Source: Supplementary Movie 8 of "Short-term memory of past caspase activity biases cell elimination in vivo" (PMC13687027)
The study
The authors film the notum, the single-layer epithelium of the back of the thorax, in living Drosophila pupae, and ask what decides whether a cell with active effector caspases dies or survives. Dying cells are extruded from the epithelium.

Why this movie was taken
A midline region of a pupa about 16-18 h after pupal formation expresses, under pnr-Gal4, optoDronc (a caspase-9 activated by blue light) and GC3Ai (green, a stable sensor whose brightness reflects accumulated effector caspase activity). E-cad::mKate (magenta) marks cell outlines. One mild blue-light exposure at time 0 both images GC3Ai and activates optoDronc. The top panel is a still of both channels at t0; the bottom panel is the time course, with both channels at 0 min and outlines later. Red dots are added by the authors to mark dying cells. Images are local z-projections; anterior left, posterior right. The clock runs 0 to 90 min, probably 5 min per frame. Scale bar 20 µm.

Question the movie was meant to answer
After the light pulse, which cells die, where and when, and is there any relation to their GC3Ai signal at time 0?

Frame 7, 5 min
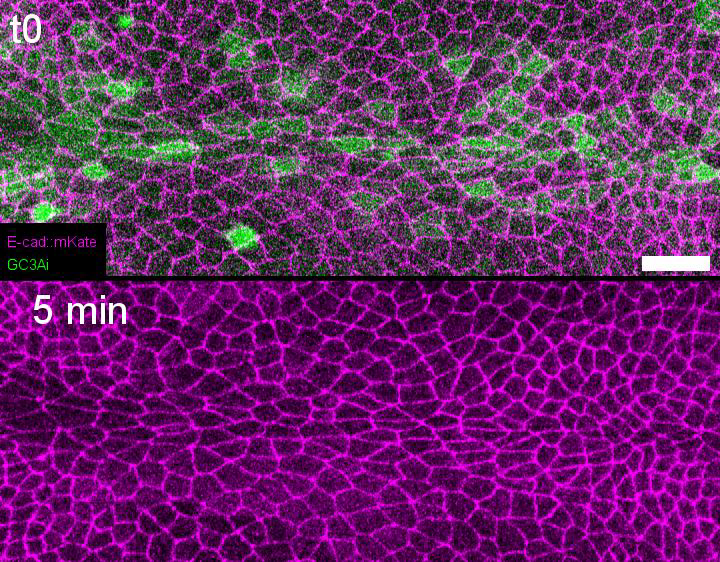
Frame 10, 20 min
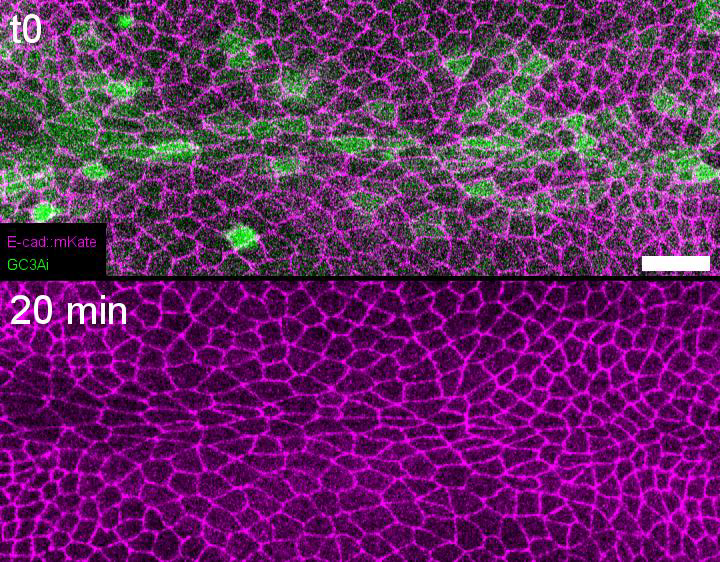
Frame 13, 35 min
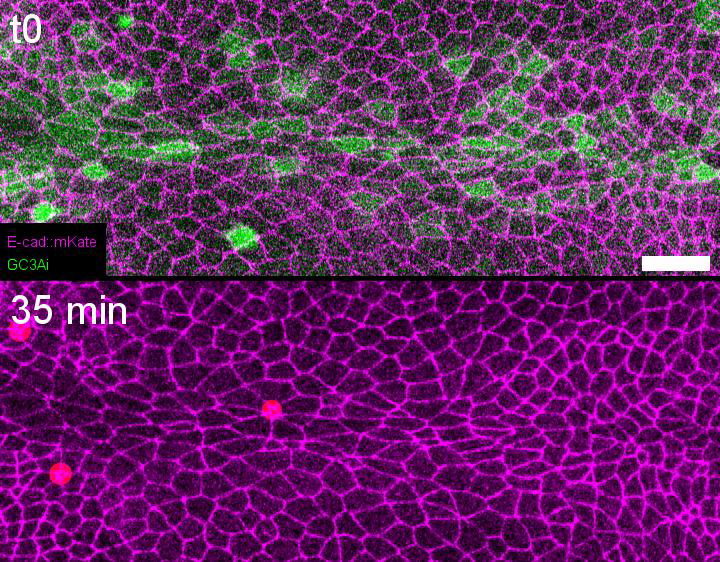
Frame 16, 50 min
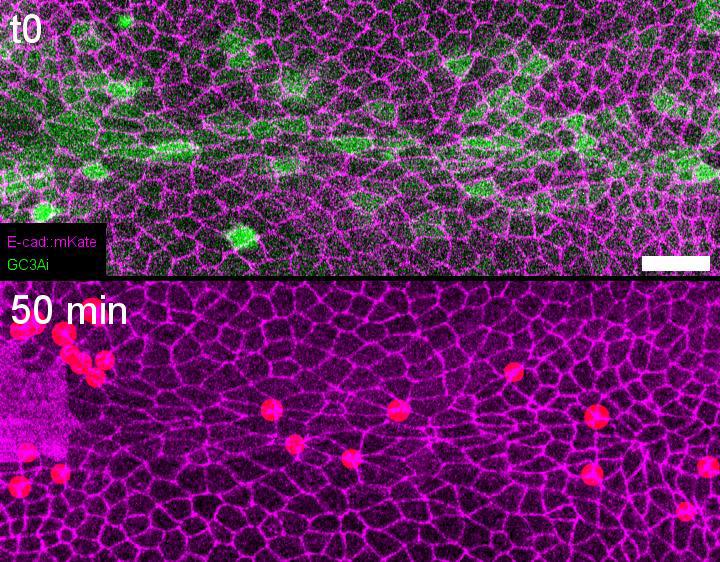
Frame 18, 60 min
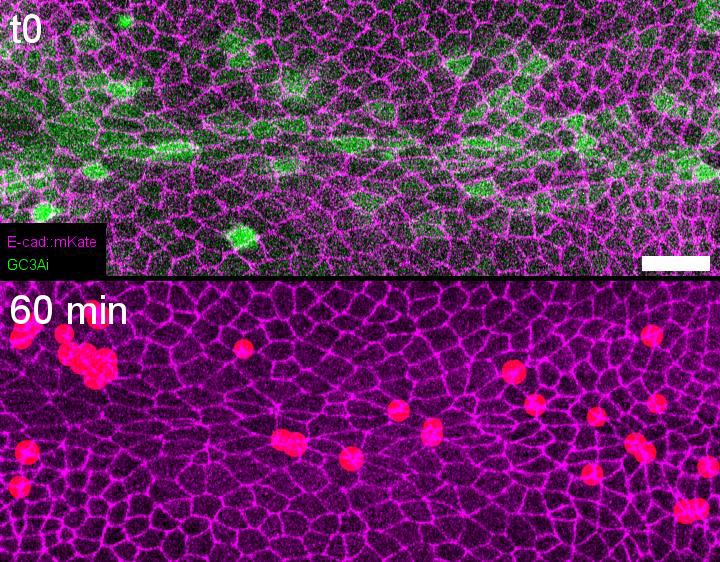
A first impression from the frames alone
A contiguous group of cells shrinks and is lost almost as a unit. Frames: several adjacent cells already have small, crowded apices by about 20-35 min. Marks then fill the area at 40-55 min until they overlap, with no open hole in the E-cad mesh. Known: in this tissue a dying cell activates ERK in its neighbours, which protects them and disperses deaths, and clustered elimination is thought to threaten sealing. Inference: a shared push may commit neighbours before protection can act, or the group may share high optoDronc, low inhibitor or compression. The long interval between visible crowding and marking also suggests that the cells slow each other's closure, because neighbours that are themselves constricting cannot stretch inward.

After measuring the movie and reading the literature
Neighbouring fly cells die in a staggered cluster
In one spot of one fly pupa's back skin, six touching cells shrank after a light pulse that switches on a cell-death enzyme, and nine deaths were marked there over 40 minutes, but one after another and not as a unit, and cell position explains much of the grouping.

First, what could not be tested. There is no ERK, optoDronc or tension readout, so cause is inferred; Fig 3D,E could not be opened; and the likeliest precedent, Valon 2021, was unavailable.

The notum normally spreads deaths out: a dying cell raises ERK in its neighbours and protects them. The first reader saw an anterior group vanish almost as a unit. The group is real: 6 of 6 tracked touching cells shrink before dots cover them, 4 of 6 to half or less (outlines). Nine deaths are marked there; 6 could be linked to tracked cells and 3 could not.

It is not a unit. Constriction starts between 10 and 40 min, and marks peak from 50 to 90 min, 7 of 9 within 15 min. Each dot is a five-frame stamp lasting about 25 min, so overlap exaggerates simultaneity.

Why there? Marked cells had more GC3Ai at t0 (median 95 v 61; 36 deaths among 569 segmented cells), the paper's own account. GC3Ai alone predicts 9.4 adjacent pairs against 18 seen (p=0.011; p<=0.0005 in variants). Adding position weakens this to p 0.02-0.13, and the largest group of 7 is then unremarkable (p=0.21). Half the pairs lie outside this cluster, and 11 of 18 die 15-25 min apart. The brightest neighbour survived and expanded.

The "before protection can act" idea is therefore weak: 3 of 6 onsets come at least 15 min after the first, the ERK-to-caspase lag quoted by the authors. Mutual slowing is not supported: median onset to mark is 37.5 min here (n=6) and in 8 eye-chosen traces elsewhere.

Repetition does not show a light effect. Groups of three or more occur in 3 of 4 lit panels, not in the early one closest in stage, and also in the one unlit control, which exceeds its lit partner at the looser radius.

The nearest paper I opened, PMC11472926, reports clustered death beyond chance in larval abdominal cells with low ERK. The source passages I read describe regional sensitivity and clustered death maps but not this group. What is left is one staggered group in one pupa, picked after viewing. I read it as a sensitised patch responding to a common pulse (about 60%, inferred). More pupae, a matched unlit control, tagged optoDronc and an ERK sensor would decide.

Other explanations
1. Regional factor other than past caspase, such as optoDronc level, inhibitor level or compression (about 20% as main cause): position absorbs much of the excess and the authors state unknown patterned factors remain in hid RNAi. None was measured.
2. Developmental clustering independent of the pulse (about 15%): the unlit control groups as much. Against: no dot before 30 min and 23 of 40 scored deaths at 55-65 min, though there is no unlit control of this genotype and region.
3. Coupling between dying cells, by failed ERK protection or mechanics (about 5% as main cause): excess over GC3Ai is compatible; staggered onsets and the position model argue against.
4. Mutual slowing of closure: not supported, equal medians, but n=6 and 8 and eye-chosen controls.
5. Dot artefact: rejected for shrinkage, which precedes the dots; accepted for apparent simultaneity.

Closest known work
PMC11472926 (Yuswan 2024, PLoS Biol; opened, passages read) is the nearest opened: clusters of 3 or more adjacent cells dying together, beyond a random simulation, when apoptosis-induced ERK is lost, with no visible sealing loss. Differs: abdominal larval cells, developmental or EGFR loss. It also says induced deaths in the pupal thorax make transient gaps, citing Valon 2021.
PMC8221813 (Valon 2021, Dev Cell; tried, not in the open collection): likely direct precedent for this tissue; unread, so novelty stays uncertain.
PMC9233712 (Villars 2022; opened, passages read): optoDronc in notum clones gives constriction and extrusion; adjacency not addressed in what I read.
PMC13687027 (source; passages read): regional clustering and ERK protection.
Left as new: only one described group, its staggered timing, and an adjacency count against GC3Ai in one pupa.

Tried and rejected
Not run: ERK, optoDronc or tension readout (none in the movie); a null model in Movies 3 and 6; a matched unlit control of this genotype (none found in the listing). Calls are spent.
Weak points: the watershed over-splits some cells, cell links A-F were set by hand, and F at 10 min was dropped as a segmentation error (59.7 um2). Automatic back-tracking failed for many midline cells, so 8 clean traces were chosen by eye, two of them an adjacent pair. Marks under the clock text were excluded from the adjacency test: two detected there, and others near x 90, y 313 were masked out. The 40-mark list merges some stamps and is a lower bound. D was tested both as dead and as alive. Peak-finding fused overlapping dots, so fixed stamps were fitted instead. Mutual slowing was not supported. Local-rate nulls use the deaths themselves.

